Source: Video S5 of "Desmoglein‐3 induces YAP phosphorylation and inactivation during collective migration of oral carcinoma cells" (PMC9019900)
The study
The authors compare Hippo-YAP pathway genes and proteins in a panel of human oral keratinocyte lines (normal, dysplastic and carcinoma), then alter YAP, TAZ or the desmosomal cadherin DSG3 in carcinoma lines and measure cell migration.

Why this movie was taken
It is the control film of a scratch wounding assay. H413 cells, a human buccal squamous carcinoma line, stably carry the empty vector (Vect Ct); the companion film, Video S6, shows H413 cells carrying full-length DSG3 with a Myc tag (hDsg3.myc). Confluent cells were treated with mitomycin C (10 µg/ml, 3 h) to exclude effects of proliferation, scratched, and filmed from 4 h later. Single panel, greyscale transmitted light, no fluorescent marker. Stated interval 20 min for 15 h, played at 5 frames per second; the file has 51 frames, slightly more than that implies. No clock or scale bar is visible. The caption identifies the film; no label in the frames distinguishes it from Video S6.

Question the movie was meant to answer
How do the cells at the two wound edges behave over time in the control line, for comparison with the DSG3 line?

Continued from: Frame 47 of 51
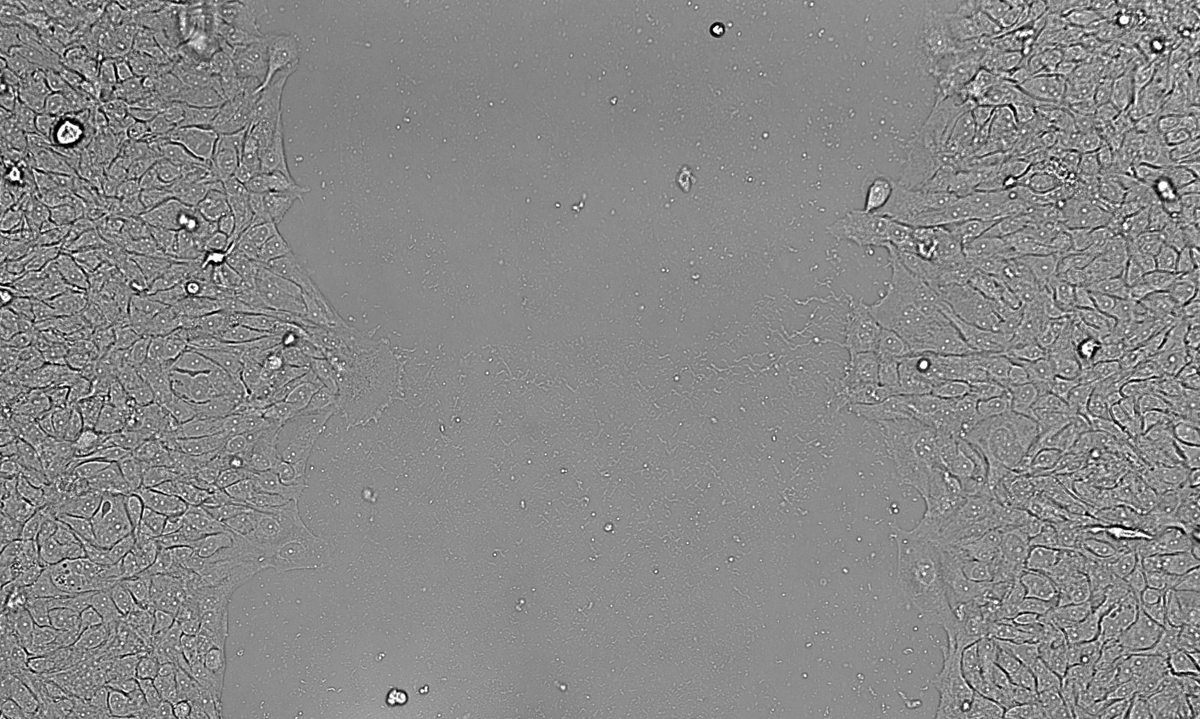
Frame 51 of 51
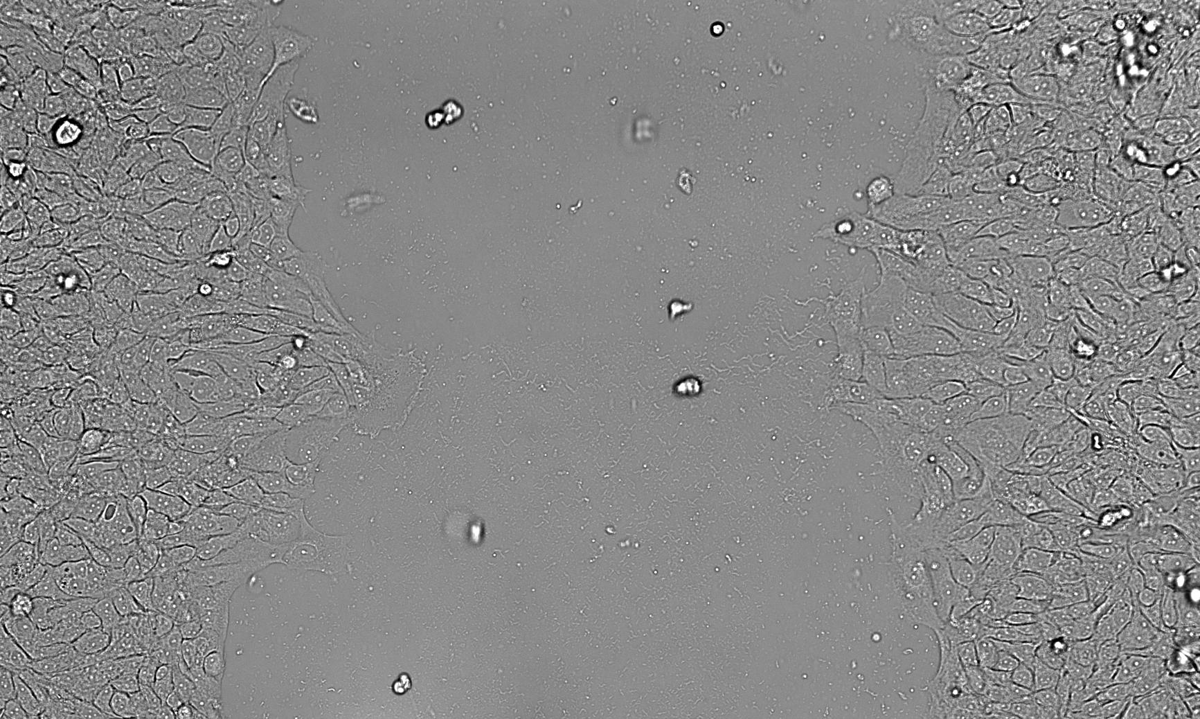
The H413 sheets end the film still crawling as joined fronts, at an uneven pace. The left-hand leader's ragged fan creeps forward by less than a cell width, and the lower point and the tailed upper cell also extend a little, probably through continuing Rac-driven protrusion. On the right, most of the middle margin gains only slightly, but the cell at its upper corner spreads most of a cell width along the gap side of the arc. The notch above the large flat cell stays sharply concave until the last interval, when a thin lamella partly fills it from below, while that cell's nucleus edges forward.

The new fringed front at the upper right advances modestly, supporting takeover by a follower, whereas the former leader rounds up again. The lowest left margin remains still.

The bright bodies now in the gap, some out of focus, appear abruptly, so they are drifting debris or shed cells, not breakaway migrants. Deeper on the right, a refractile spindle becomes compact, possibly a dying or contracting cell.

More than 15 h of filming therefore leaves a wide gap: this control line migrates collectively but unevenly. Any DSG3 effect must be judged against Video S6.

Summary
H413 carcinoma cells move into the scratch as joined sheets: margin cells crawl, probably on Rac-driven lamellipodia gripping through integrins, and junctions draw followers along. Times are nominal, from the start of filming, 4 h after scratching. At 0–1 h 20 min, the margins mostly reshape, with a slight local gain on the right. By 3 h 40 min both sheets migrate, nuclei following the fringes, so this is traction and not only protrusion. From 6 h to 8 h 20 min, leader-like cells form shallow fingers with elongated followers. Around 10 h 40 min the right-hand leaders stall while lagging margins catch up and the left-hand fan keeps widening. By 13 h the right-hand sheet advances as a broad front, strongest at its middle and at a large lower cell; the upper right tip cell has rounded and a follower apparently replaces it. Near 15 h a new leader with a long tail emerges high on the left. At 16 h 40 min the left-hand leader carries a wide fan, and the gap has narrowed by about 45% at mid-height but only about 11% at the bottom. One margin cell probably divides (about 7–10 h) despite mitomycin C; a single event cannot account for the closure, so migration and spreading drive it.

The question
In the control line, both edges advance slowly, collectively and unevenly, with the gap still open at the end. Leaders emerge, pause, resume or are replaced, while most margin cells stay joined; the rounded upper right cell is the one whose attachment is uncertain. The lowest left margin scarcely moves. Frames 1 and 5 show the slow start, 26 the fingers, 40 the broad right-hand front and 51 the incomplete closure. Set beside it, Video S6 (H413 with extra DSG3) shows straighter margins that gain only about one cell width in the same number of frames and form no long fingers, whereas here the fastest margin gains several cell widths. The direction fits a later report that raised DSG3 restrains collective migration of H413 cells, with lower EGFR signalling and YAP activity (PMC10705960). Each film is one field without a scale bar, so two films cannot establish the size of the effect, and neither reports EGFR or YAP.

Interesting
1. *Leader replacement.* At the upper right, the tip cell rounds while a follower's process beneath it becomes a new front (frames 33–51). Leadership may pass to whichever cell holds adhesion; in other epithelia, followers pull on future leaders before these emerge (PMC6110746). I am fairly sure of the takeover, not its cause. Mosaic nuclear labelling with a paxillin reporter, or laser ablation of leaders, would test it.

2. *A probable division.* A lower left margin cell rounds, pinches, blebs and re-spreads as what look like two cells (frames 22–31). It may have escaped the drug or been past replication when treated. I am fairly sure of mitotic rounding and cleavage, less sure of two viable daughters. A histone reporter would settle it, and EdU labelling would show how complete the growth arrest is.

3. *Large, flat margin cells.* Many late front cells look larger than the initial packed ones, especially on the right (frames 40–51). Spreading may add to closure, and mitomycin C may enlarge cells. I am fairly sure of the flattening, unsure of true growth. Nuclear tracking, volume measurement and untreated controls would separate spreading, growth and migration.

